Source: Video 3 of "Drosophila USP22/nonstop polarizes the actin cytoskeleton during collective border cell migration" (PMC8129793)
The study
The authors film border cells, a small cluster of outer border cells around a pair of polar cells, in cultured Drosophila egg chambers dissected from the ovary. They test what the deubiquitinating enzyme nonstop (USP22) does in these cells.

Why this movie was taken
It is the wild-type control, with MARCM clones made on a chromosome that does not carry a nonstop mutation. Clone cells carry nuclear GFP; LifeAct-GFP, driven by slbo, labels F-actin in border cells. Both are GFP and appear together in one grey channel, so nuclei and actin are told apart by shape and place. Single panel; confocal z-stack projection, with egg chambers in the analysis turned so that anterior is left. The printed clock runs from 0 to 340 min over 35 frames, about 10 min apart (the methods give 3 min between stacks; the clock is used here). Scale bar 50 µm.

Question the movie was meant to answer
In a control egg chamber, how do the position and shape of the border cell cluster and its actin-based extensions change over time, if at all?

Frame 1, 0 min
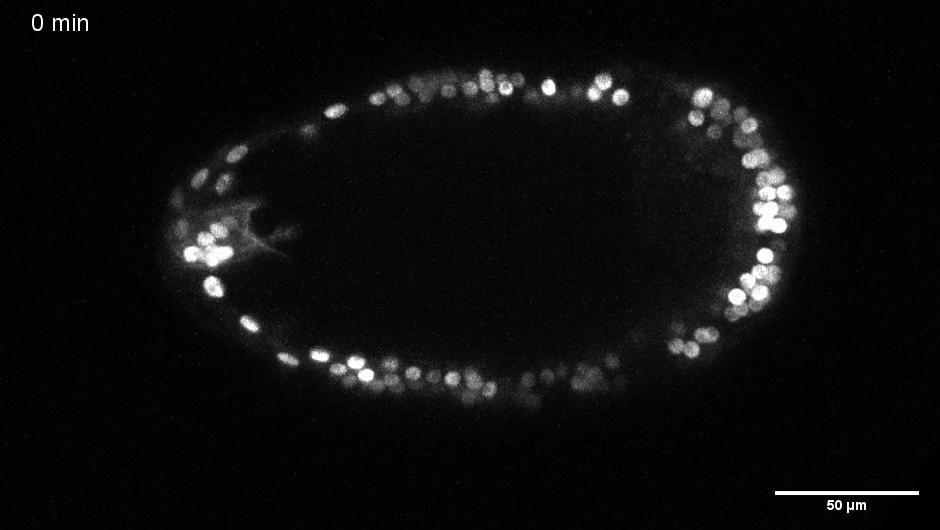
This is a Drosophila egg chamber, probably early in stage 9: a germline of nurse cells and oocyte, dark here because it carries neither GFP, wrapped in a follicular epithelium. The oocyte is only just visible as a faintly brighter compartment in about the posterior quarter. Clone nuclei mark part of the epithelium. At the anterior they are sparse and elongated, as expected where follicle cells flatten first. The round, crowded nuclei not only surround the oocyte but still extend over most of the nurse cells, so these follicle cells have much of their posterior retraction ahead of them.

From other work, the anterior polar cells secrete Unpaired, which activates JAK/STAT in their neighbours and turns on slbo, making them border cells (PMC9519887). These cells then detach as a cluster and crawl between nurse cells to the oocyte, steered by its ligands for the PDGF/VEGF- and EGF-type receptors, which control Rac-driven actin protrusion (PMC6718686). This control sets the pace and protrusive behaviour against which loss of nonstop can be judged.

At the start, the cluster has not yet left: its nuclei sit grouped at the anterior tip, against the epithelium. It is already polarised, though. LifeAct shows F-actin-rich arms reaching about 20 µm or more past the nuclei into the germline, probably probing the junctions between nurse cells. The notch between the arms, about 10 µm across, is probably just the space separating two protrusions, though it could straddle the edge of a nurse cell.

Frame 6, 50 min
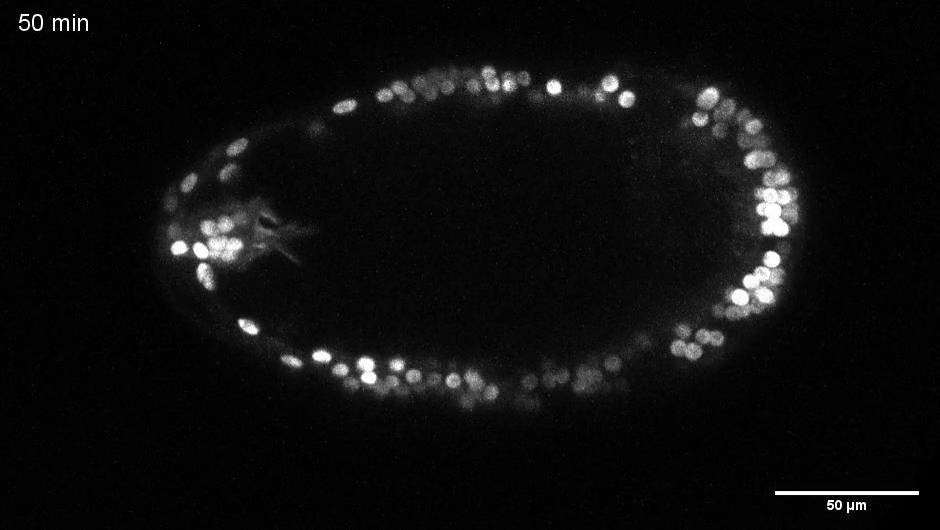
The border cells are beginning to move inward, slowly and front-first. Most of the cluster's nuclei have advanced only 2–3 µm, while two bright nuclei grouped with them at the start have shifted about 4 µm the other way. Roughly half of that shift comes from the chamber itself, whose anterior end moves outward by about 2 µm, and a nearby flank nucleus shifts anteriorly as well. These two cells are therefore probably epithelial neighbours riding with the epithelium, although trailing border cells are possible. The second still touches the cluster's rear nuclei, so detachment is not yet shown.

The F-actin arms have changed more than the cell bodies. They extend, fork and re-form while still pointing posteriorly, and their tips now reach about 5 µm farther. This fits actin polymerization driving the front while rear adhesion to the epithelium probably still limits the pace.

The arms have also closed around the notch, which has become a small hole and then a slit, as expected if neighbouring protrusions fold together or overlap in the projection.

Follicle cells over the nurse cells are already retracting: leading nuclei of the crowded layer on one flank move 3–4 µm posteriorly.

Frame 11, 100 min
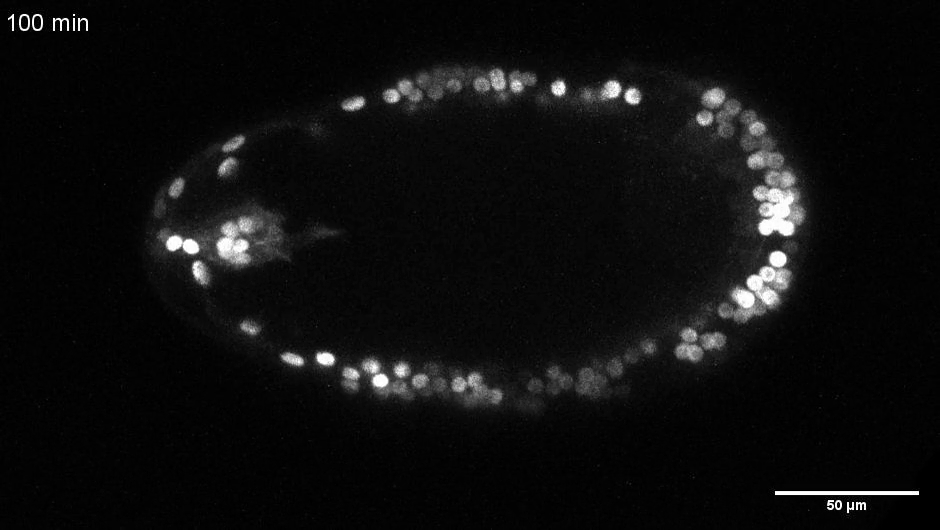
The border cells are separating from the anterior epithelium and settling on one main leading protrusion. The cluster's nuclei move posteriorly together by about 5 µm and leave both bright nuclei behind, including the one that was touching their rear. Those two keep the same spacing from each other, so it is the cluster that departs. Both shift slightly anteriorly with the chamber's anterior end, which moves outward another 3 µm, as epithelial neighbours should. About a third of the roughly 7 µm of new separation comes from this shift, and the rest from migration. The widening gap supports detachment, although a thin or weakly labelled tether could still span it.

The front does not advance with the nuclei. Its F-actin tip stays near its earlier reach until about 80 min, then extends roughly 8–10 µm by 100 min. Meanwhile the side arm lengthens again, then shortens, and the slit closes. This suggests competition among protrusions: guidance-receptor and Rac signalling probably stabilizes the winner, while cell–cell coupling restrains the others. Neither is measured here.

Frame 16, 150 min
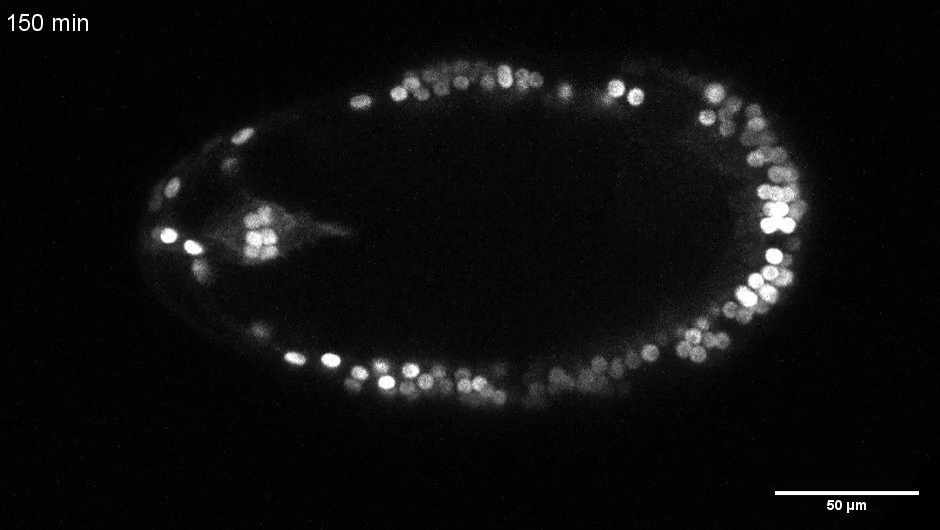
The border cells are now hauling their bodies forward behind the leading protrusion. The cluster's nuclei hardly move at first, then advance fairly steadily after 110 min, about 8–9 µm in all. The F-actin tip holds or draws back slightly until 120 min, then extends by 140 min and pauses, netting only about 3 µm. The bodies are therefore catching up with a front already in place. This fits the protrusion gripping the nurse cells, probably through E-cadherin, while myosin contraction and release at the rear bring the cells up; neither is labelled.

The side spike shrinks away, and the rounded front becomes a continuous taper into one protrusion, supporting the single-leader reading. The nuclei also regroup, so cells may be shifting places or the cluster turning.

The two bright anterior nuclei stay behind, as epithelial neighbours should. Faint LifeAct now tapers from the cluster's rear toward them, probably a trailing tether, so detachment may still be incomplete.

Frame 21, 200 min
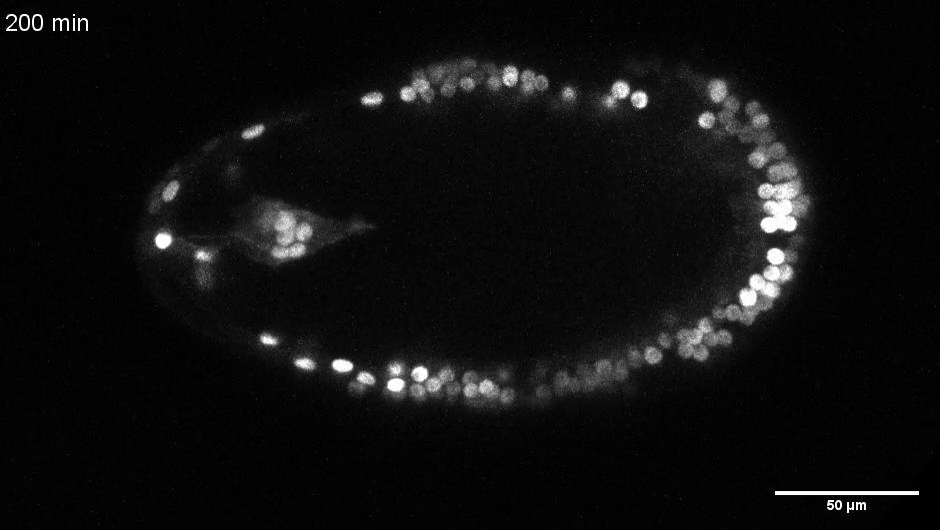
The border cells are now migrating as a cohesive cluster, with front and bodies advancing together. The nuclei move about 10 µm toward the oocyte, in uneven steps, and the leading tip gains about 8 µm. The tip first draws back, broadening and briefly forking by 170 min, then extends again into a point. Meanwhile its narrow neck widens into a cone, probably as leading-cell cytoplasm flows into the protrusion. The nuclei shift from neat pairs to a staggered group, supporting cell rearrangement or slow turning.

At the rear, a thin LifeAct strand now clearly spans the gap toward the anterior tip, confirming a tether. It is probably a trailing border cell process still held by adhesion, yet it does not stop the advance.

The epithelium is moving too: flank nuclei over the nurse cells shift 3–4 µm posteriorly while the posterior ones stay put. This fits stage 9, when follicle cells retract toward the oocyte as anterior cells flatten. The second bright anterior nucleus moves similarly, as an epithelial neighbour would.

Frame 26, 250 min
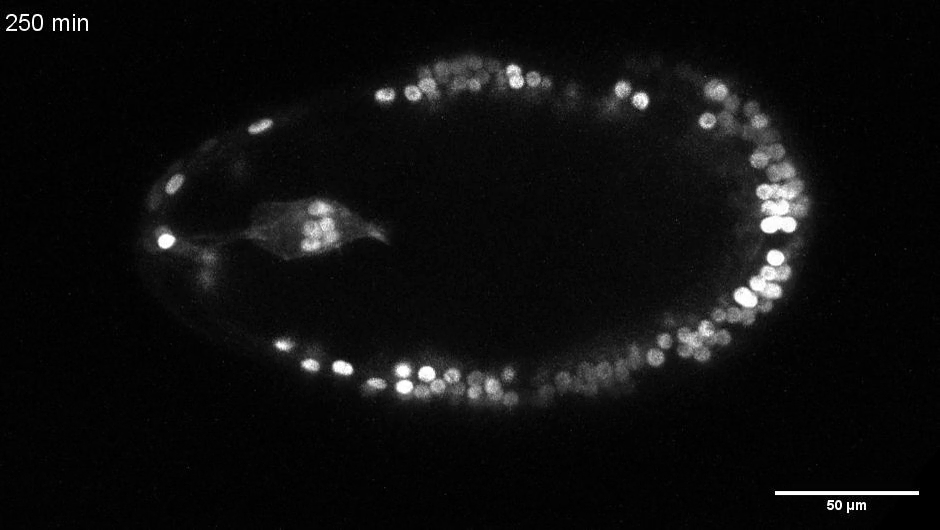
The border cells keep migrating as a cohesive cluster, with the nuclei now moving faster than either end. They advance about 10 µm toward the oocyte, fairly steadily until 240 min and then more slowly, while the leading tip gains only about 5 µm. The nuclei pass from paired rows into a compact band across the front half of the cluster, leaving more cytoplasm behind them. Forward contractile flow or cell rearrangement could both do this.

The leading cell keeps one main protrusion. A thin side spike rises near its base at 210–220 min and is gone by 230 min, so lateral probing is still tried but not sustained. From 240 min the protrusion's end broadens and curves sideways, probably as actin growth follows a nurse-cell junction or samples a new path, without a second major arm forming.

The rear draws into a sharper cone running into the LifeAct tether, which still reaches toward the anterior tip. This suggests tension, so the cluster is advancing without full release.

Flank follicle nuclei move another 3–5 µm posteriorly in places while the posterior layer holds still, so epithelial retraction continues alongside.

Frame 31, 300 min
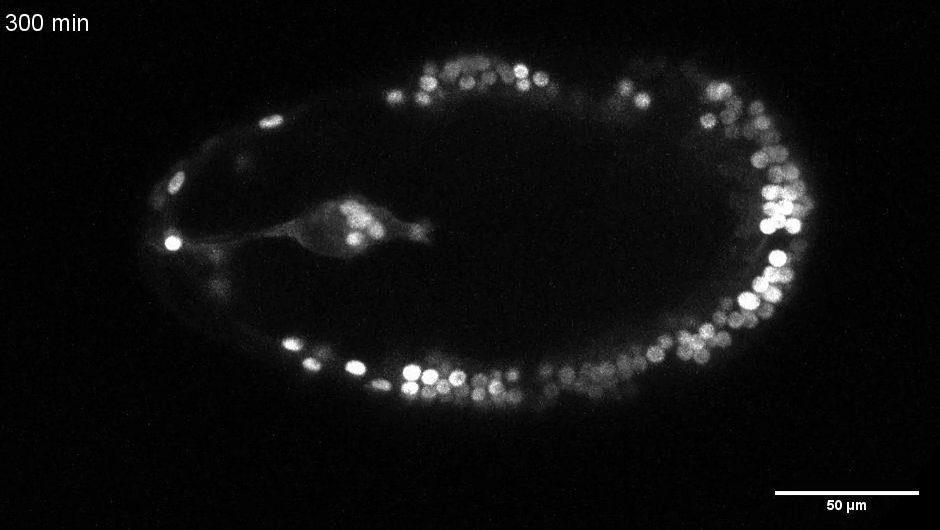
The border cells are now at their fastest so far, and the whole cluster translocates as a unit. Nuclei, leading tip and the rear of the body each advance about 14 µm toward the oocyte, close to 0.3 µm/min, compared with about 10 µm for the nuclei in each of the last two intervals.

The nuclei move fairly steadily while the leading protrusion cycles. It gives up its sideways curve, extends straight through 290 min, then stops and splays into a small fork. The curve was therefore probably brief probing. The fork may be actin growing along two nurse-cell junctions, while the cells behind keep pulling forward on grip already made.

The nuclei slant into an oblique row, so rearrangement or turning continues. Short F-actin spikes roughen the cluster's flanks at 270–290 min, but by 300 min the body is smoother and rounder, so side protrusions stay small and short-lived.

The tether lengthens by roughly 12 µm without breaking, and its base thickens into a long taper. It seems to pay out, probably drawing membrane and cytoplasm from a trailing cell, so any tension it carries is not limiting speed.

Flank follicle nuclei retract another 3–5 µm.

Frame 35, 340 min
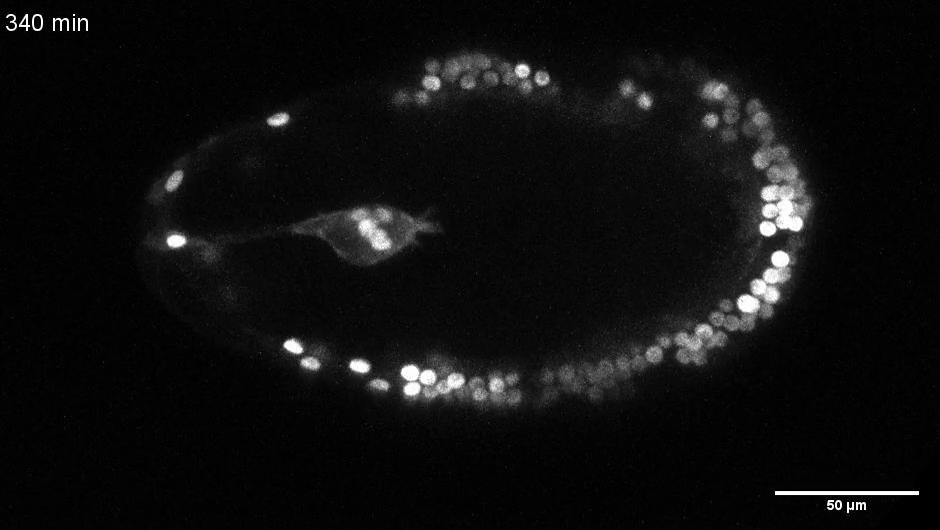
The border cells slow sharply but keep their polarity. The nuclei advance only about 4–5 µm in 40 min, mostly between 310 and 330 min, against 14 µm before, and the leading tip gains about 3 µm. The earlier fork draws together into a blunt protrusion, extends to 330 min, then splits into short spikes, so the front keeps remodelling F-actin without much net gain.

The nuclei meanwhile repack from an oblique row into a tight group and back into a staggered row, as the body bulges to one side. The cells are probably swapping places or turning; in other work, border cells exchange positions and clusters advance more slowly while rotating than while running (PMC5382290).

The tether still spans the gap but looks fainter and thinner; stretching or focus drift could explain this, as deep nuclei nearby dim too. Full release is therefore not shown.

Follicle cells slow on one flank only. There most leading nuclei shift about 1 µm or less, while on the opposite flank they still retract about 2.5–3 µm, much as in the preceding 40 min. A general failure of the cultured chamber is therefore an unlikely cause of the cluster's slowdown. The movie ends with the leading tip still about 50 µm short of the faintly visible oocyte border, the nuclei having covered about two-fifths of the way.

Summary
Border cells leave the anterior epithelium and crawl as a cluster between nurse cells toward the oocyte. Guidance-receptor and Rac signalling, known from other work, favour protrusion at the front, and grip with myosin contraction probably brings the bodies up. LifeAct-labelled arms already point into the germline at 0 min, while the nuclei sit at the epithelium. By 100 min the nuclei have advanced about 7 µm, two probable epithelial neighbours stay behind as the chamber's anterior end extends about 5 µm outward, and one main protrusion leads. The bodies then catch up with this front, and by 200 min the cluster migrates cohesively, trailing an F-actin tether. It moves fastest between 250 and 300 min, about 14 µm, then slows sharply by 340 min. The nuclei travel roughly 55 µm in all, about two-fifths of the way to the oocyte, and repeatedly regroup, suggesting cell exchange or turning. Follicle cells over the nurse cells retract posteriorly from the start, and the posterior layer largely stays put. Neither arrival at the oocyte nor full release of the tether is seen.

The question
Position and overall shape are answered clearly for this chamber. The cluster advances posteriorly throughout but at uneven speed (0, 100, 200, 250 and 340 min), changing from a broad, multi-armed group to a tapered body, then a rounder one with a long rear process. Its tip ends about 50 µm short of the oocyte. Even the peak, about 0.3 µm/min, is below the roughly 0.64 µm/min average reported for efficiently migrating wild-type clusters (PMC9556596), and another control from this study goes most of the way in about 330 min. Extensions are answered partly. Several arms at 0 min give way to one dominant posterior-pointing leader by 100–200 min, which curves at 250 min and ends in short spikes at 340 min, with a tether behind. Side spikes after 200 min are short and transient. Projection, ten-minute steps and shared GFP can hide brief or overlapping arms and which cell owns each. One control shows nothing about nonstop's effect or typical variation.

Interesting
1. The rear tether lengthens to about 40 µm without stopping the cluster. It could be a trailing border cell process held by adhesion, or belong to a stretched anterior neighbour. Its presence is fairly certain, its owner is not. Label membranes by cell and sever it with a laser: recoil and a speed change would reveal load.

2. Protrusion and body movement are partly uncoupled: the tip stalls while nuclei advance (110–120 min), and forks while they move fast (by 300 min). Grip and contraction may outlast each actin burst. Moderately sure; image myosin and a Rac sensor with a separate nuclear marker, at shorter intervals.

3. The cluster starts well behind the front of crowded follicle nuclei and nearly catches it by 340 min, covering about 55 µm while leading flank nuclei retract roughly 15–25 µm. They are not locked together: flank retraction is under way before the cluster detaches, and when the cluster slows at the end, one flank slows but the other continues. This argues for a local cause, such as cell rearrangement or a hard stretch of path, over failing culture. The tracking is fairly clear, the cause speculative. Block follicle retraction or cluster migration separately, and label nurse-cell membranes to see what the cluster meets.

